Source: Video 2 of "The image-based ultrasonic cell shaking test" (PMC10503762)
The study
The authors develop a method to load living adherent cells at ultrasonic frequency and film them. Human osteosarcoma MG-63 cells are seeded on a transparent PMMA (plastic) strip with a PDMS well holding culture medium. One end of the strip is glued to a sonotrode, and its length is tuned so that it resonates at 20 kHz.

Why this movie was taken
It is one of the example recordings of cells filmed during excitation; this one shows a single cell. There are no fluorescent markers: it is a transmitted-light image under pulsed laser illumination, 40x, taken with an ultra-high-speed camera; the protocol uses phase contrast. The stated setting is 20% sonotrode power for 1 s, a vibration period of 50 µs. 128 frames at 500,000 frames per second, 2 µs apart, clock 0 to 254 µs. Scale bar 100 µm. The broad rings are an optical artefact (laser interference at the sensor's cover glass). The field's position along the strip is not stated for this movie.

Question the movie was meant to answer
What, if anything, happens to the position, outline and interior of a single attached cell while its substrate is vibrated?

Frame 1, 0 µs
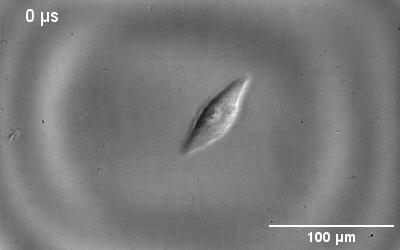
A single MG-63 osteosarcoma cell sits attached to the plastic strip, with no neighbours in view, so any force it receives comes through its own adhesions and the surrounding medium. It has the spindle form of a spread, osteoblast-like cell, about 80 µm long and 25 µm across its middle, tapering to two opposite tips. Cells like this typically hold such a shape with actin bundles under tension, anchored through integrin adhesions that often concentrate near the tips; none of these are labelled here. The thicker middle, where the granular texture lies, probably holds the nucleus and crowded organelles. The shaded flank and bright opposite edge come from refraction by the cell body and are not a structural asymmetry.

The experiment will shake the strip at 20 kHz, giving about five cycles in 254 µs. Actin remodelling, adhesion turnover and crawling take seconds to minutes, so anything seen here should be passive mechanics: the cell riding with its substrate, lagging, shearing, stretching or detaching.

At present the outline is smooth and continuous, both tips are extended, and there is no blebbing or rounding, consistent with an intact, well-attached cell. One frame cannot show whether the strip is already moving, or whether the cell is alive.

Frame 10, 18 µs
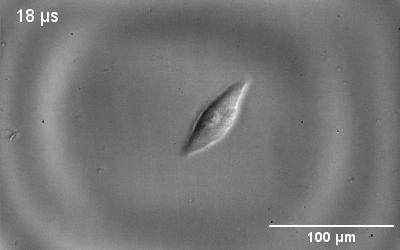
The attached cell is being carried bodily by the vibrating strip. Its granular middle shifts about 2.7 µm, obliquely to the cell's long axis, reaches its turning point near 14 µs, and by 18 µs has crept back about 0.3 µm. The strip was therefore already moving at the first frame, and the 50 µs drive sets the timing.

A few faint marks around the cell, probably on the plastic, move along the same path by a similar amount; other specks stay fixed and probably lie in the optics. The marks and the lower tip turn near 11-12 µs, about 3 µs before the granular middle. The tip is thus probably held to the plastic, while the thicker cell body trails slightly, so the cell is not perfectly rigid.

The tips stay extended and no bleb or peeling edge appears, so adhesions and actin cortex are probably transmitting the motion to a cytoplasm that behaves as a soft gel with some viscous lag. Stretch of the plastic beneath one cell should be tiny, because the wavelength is centimetres long.

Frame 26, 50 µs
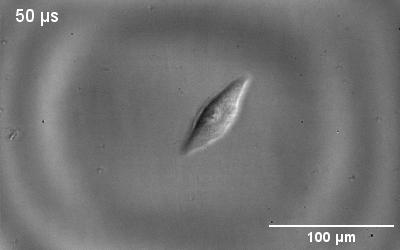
The cell has swung across its whole path, reversed and started back, still carried by the strip. From 14 µs its body travels about 4.6 µm the opposite way, slows to a turn near 39 µs, and has come back roughly 2 µm by 50 µs, almost exactly where it was at 0 µs. Turning points 25 µs apart match a 20 kHz drive, so this is forced oscillation rather than drift or crawling.

An amplitude near 2.3 µm at this frequency implies peak acceleration of roughly 3,700 g, reversing every half cycle. The outline nevertheless stays smooth and both tips turn back with the cell, so the adhesions are probably holding.

Medium well above the plastic should lag and swing less, so oscillating fluid shear probably drags on the thicker middle. The granular middle does sway: it again turns about 3 µs after the lower tip and the marks on the plastic. That corresponds to roughly half to one micrometre of relative motion each way, small beside the stroke.

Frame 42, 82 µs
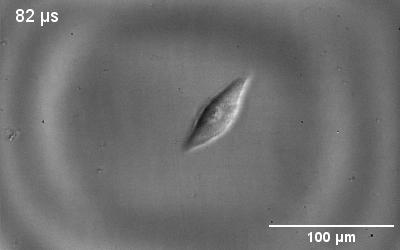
The cell is still riding the strip, now in its second cycle. Its body finishes the stroke already under way at 50 µs, turns near 64 µs, then swings back roughly 3.8 µm by 82 µs, slowing toward the far end of its path. The lower tip turns near 61 µs, so the body trails by the same 3 µs as before.

This repetition tests the adhesions: slip or peeling would probably leave a growing offset or a lifted tip. Neither is visible; the cell returns to the same places one period later, and the thin margin along the shaded flank persists. The attachments therefore probably hold, while the cell body sways over its base and recovers each cycle, as a viscoelastic gel would.

The faint tips are hard to locate, so small differences between their displacements do not establish stretch of the whole cell. Two cycles cannot exclude fatigue of adhesions or cytoskeleton over the 1 s exposure, about 20,000 cycles.

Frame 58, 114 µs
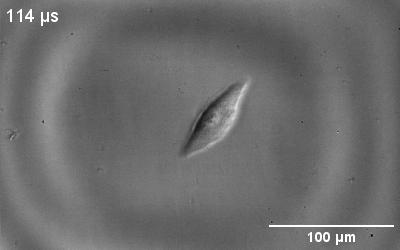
The cell completes another reversal and return stroke, still moving with the strip. Its body slows to a turn near 89 µs, then travels about 4.6 µm to reach the next turn near 114 µs; about 3 µm of this falls between 88 and 104 µs. The path lies only about 20° from the cell's long axis, so the load should alternate mainly from tip to tip, along the direction in which tensed actin bundles probably run.

Peak speed is roughly 0.3 m/s. In water-like medium, that implies fluid shear of around 100 Pa at the plastic, far above the few pascals commonly used to stimulate bone cells. Some specks swing less and later: one moves about 40% as far as the plastic and trails it by 8 µs, another 20% as far and trails by 13 µs. An oscillating viscous layer predicts just this pairing, so they are probably particles some 4-7 µm up in the medium.

The cell body trails much less, about 3 µs, so it is held far better than fluid at similar height. A sway near 1 µm over a body several micrometres tall would be a shear strain of perhaps a tenth. Each push probably ends before many integrin bonds can unbind.

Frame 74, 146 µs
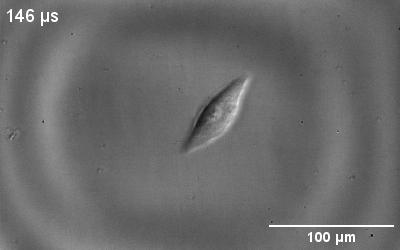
The cell is carried through another stroke, in its third cycle. Its body leaves the turning point slowly, covers about 2.7 of 4.6 µm between 120 and 130 µs, turns near 139 µs and has come back about 0.9 µm by 146 µs. This keeps the 50 µs rhythm and the same oblique path, with no cumulative offset visible.

The interior granules keep their pattern relative to one another and turn together, while the whole granular middle sways about 3 µs behind the lower tip. Diffusion would move an organelle only nanometres per cycle, so this fixed pattern suggests that nucleus and cytoplasm move as one coupled mass without resolvable internal sloshing. It does not show whether the cell is alive.

Any sensing by the cell probably cannot follow each push separately: in other work, Piezo1 currents decay over tens of milliseconds (PMC4718726), and talin stretches over about 10 s in living cells (PMC4941051). Such sensors would probably respond to accumulated or time-averaged load, which this recording is too short to reveal. Both tips remain extended, and the margin shows no bleb or progressive lifting, so attachment probably persists.

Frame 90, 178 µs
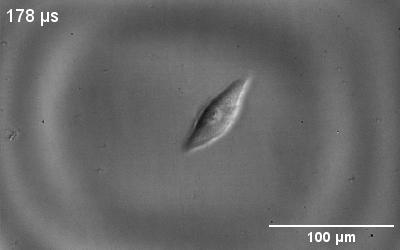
The cell is carried through another reversal and most of the way back, still driven by the strip. Its body travels about 2.7 µm in the outgoing direction by 156 µs, turns near 164 µs, then returns about 2.8 µm by 178 µs. The rhythm is unchanged.

The turn offers a useful test of internal coupling. The lower tip turns near 161 µs, with the plastic, and the granular middle with its probable nucleus about 3-4 µs later. The middle is therefore displaced one way relative to the base on the outward stroke and the other way on return, by roughly half to one micrometre. The upper tip falls between the two, trailing by about 2 µs, possibly because it is less firmly held.

This fits a cytoplasm and nucleus coupled to the adherent base through a cytoskeleton that is both elastic and viscous. In other work, rounded HeLa cells stored more energy than they dissipated up to beyond 40 kHz, but only up to about 10 kHz once actin assembly was blocked (PMC8131594), so an actin-dependent gel with some loss is plausible here too.

The thin margin beside the shaded flank persists in both directions, without progressive lifting.

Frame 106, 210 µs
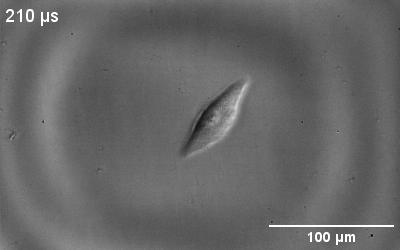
The cell is carried through another reversal and nearly a full return stroke, still passively driven. Its body gains about 1.8 µm before turning near 189 µs, then travels about 4.3 µm back by 210 µs, slowing toward the opposite limit. About 3 µm of this travel falls between 188 and 204 µs. The 50 µs rhythm persists.

Tip-to-tip length stays near 80 µm, with any cyclic change no more than about 1 µm each way and no net change, so whole-cell stretch is about 1% at most. The main deformation is instead the sway of the cell body over its base. In other work, pure lipid bilayers rupture at 2-4% area strain, whereas living plasma membranes draw on stored area and tolerate far more (PMC8564416), so these deformations would probably not tear the membrane. Small local pores would be invisible here.

Ultrasound often injures cells through cavitation, as collapsing bubbles make local jets and shear. No bubble appears beside this cell and its margin stays smooth, so the load is probably just oscillation and fluid drag, though short-lived or out-of-focus bubbles could be missed.

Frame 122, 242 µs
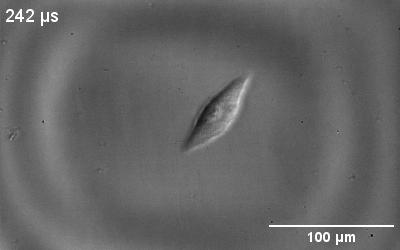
The cell is carried through one more stroke, so adhesions and body still follow the strip. Its body reaches a turn near 214 µs, makes about 3.8 µm of a 4.6 µm stroke between 216 and 232 µs, then turns near 239 µs and hardly moves from 236 to 242 µs. This is the same rhythm, now late in the fifth period.

The start and end of this stroke lie close to opposite turning points, where acceleration peaks in opposite directions. A loosely held nucleus would be thrown far out of place, yet the granular middle only follows the lower tip about 3 µs late and settles into the same path.

If the medium stays nearly still, the adhesions must accelerate the whole cell. For a guessed volume of 5 pL, within the 3-6 pL range reported for osteoblasts (PMC7664694), that takes nearly 0.2 µN. In other work, spreading fibroblasts pulled on their substrate with a total of about 0.1 to 0.6 µN (PMC2581916), so the persistent outline and apparent attachment are plausible.

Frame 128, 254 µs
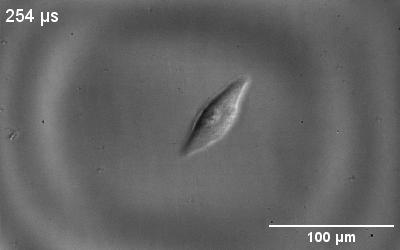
The cell is carried into its last filmed stroke, still following the strip. Its body leaves the turning point slowly, has travelled nearly 3 µm along the same path by 254 µs, and is moving near top speed when the recording ends.

This phase partly separates two loads. At mid-stroke the strip's acceleration passes through zero, so the inertial pull on the adhesions nearly vanishes while drag from the lagging medium stays high. At roughly 100 Pa over a footprint of 1,200 µm², that drag would be about 0.1 µN, close to the inertial load estimated earlier. A lag of about 3 µs leaves the granular middle trailing most near mid-stroke, by up to about 1 µm, and least at the turns. Drag and internal viscosity would produce that timing; inertia alone would displace the body most at the turns.

Over about five cycles the cell's position oscillates, and its body sways slightly over the base by the same amount each cycle. Outline and interior show no resolvable lasting change. Adhesions, cortex and cytoplasm probably act as one coupled viscoelastic body. Viability, finer strain and damage over the full 1 s remain untested.

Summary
The MG-63 cell remains spread as a spindle about 80 µm long while the plastic strip carries it back and forth. It is already moving at 0 µs; its body then reverses near 14, 39, 64, 89, 114, 139, 164, 189, 214 and 239 µs: about five 20 kHz cycles, each swing about 4.6 µm. At 254 µs it is still moving.

The cell does not move as a perfectly rigid body. The lower tip turns with faint marks that probably lie on the plastic, while the granular middle follows about 3 µs later, a relative sway of roughly 0.5-1 µm each way that repeats unchanged. No bleb, lifted tip or bubble is visible, and tip-to-tip length varies by no more than about 1 µm each way. Integrin adhesions probably transmit the motion to a tensed cortex and a cytoplasm that behaves as a viscoelastic gel. Estimated inertia and drag, each around 0.1-0.2 µN, resemble total traction reported for spreading fibroblasts (PMC2581916), so survival of the attachment is plausible. Actin remodelling, adhesion turnover and crawling are too slow to contribute, so the motion is passive; viability was not tested.

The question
Position oscillates along one oblique path at 20 kHz without net drift. Outline and interior show a small cyclic sway but no resolvable lasting change. The 0 and 50 µs frames, one period apart, nearly superimpose; 146 and 210 µs lie on opposite sides of the path with the same overall shape and granule pattern; 254 µs falls where the repeating cycle predicts.

The movie answers clearly for gross position and shape, but only partly for the interior. Granules move together, yet labels are absent, nucleus and cytoplasm cannot be separated, and the marks on the plastic are few and faint, so the sway is approximate. In the same study's scratch recordings, cells also trailed the marked plastic, some by several microseconds. Five cycles of one cell say nothing about the full 1 s or later effects.

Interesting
1. The granular middle trails the plastic by about 3 µs, most displaced near mid-stroke. Drag from the lagging medium and internal viscosity may shear the body over its adherent base. Confidence: good that it lags, low for the exact size and mechanism. Test: track a labelled nucleus and basal beads at higher magnification, with and without latrunculin or LINC-complex disruption.

2. The vibration path lies about 20° from the spindle's long axis. Alignment could send load along actin bundles to adhesions at the tips, whereas cells lying crosswise might shear more. Confidence: good for the angle, low for its importance, and it is probably chance here. Test: compare many orientations, measuring strain and detachment, with paxillin and actin labelled.

3. Some specks swing less than the plastic and correspondingly later, as particles at different heights in an oscillating viscous layer would. They may map the fluid shear the cell feels. Confidence: moderate for the pattern, low for the heights. Test: film fluorescent beads in the medium at known focal heights beside the cell.

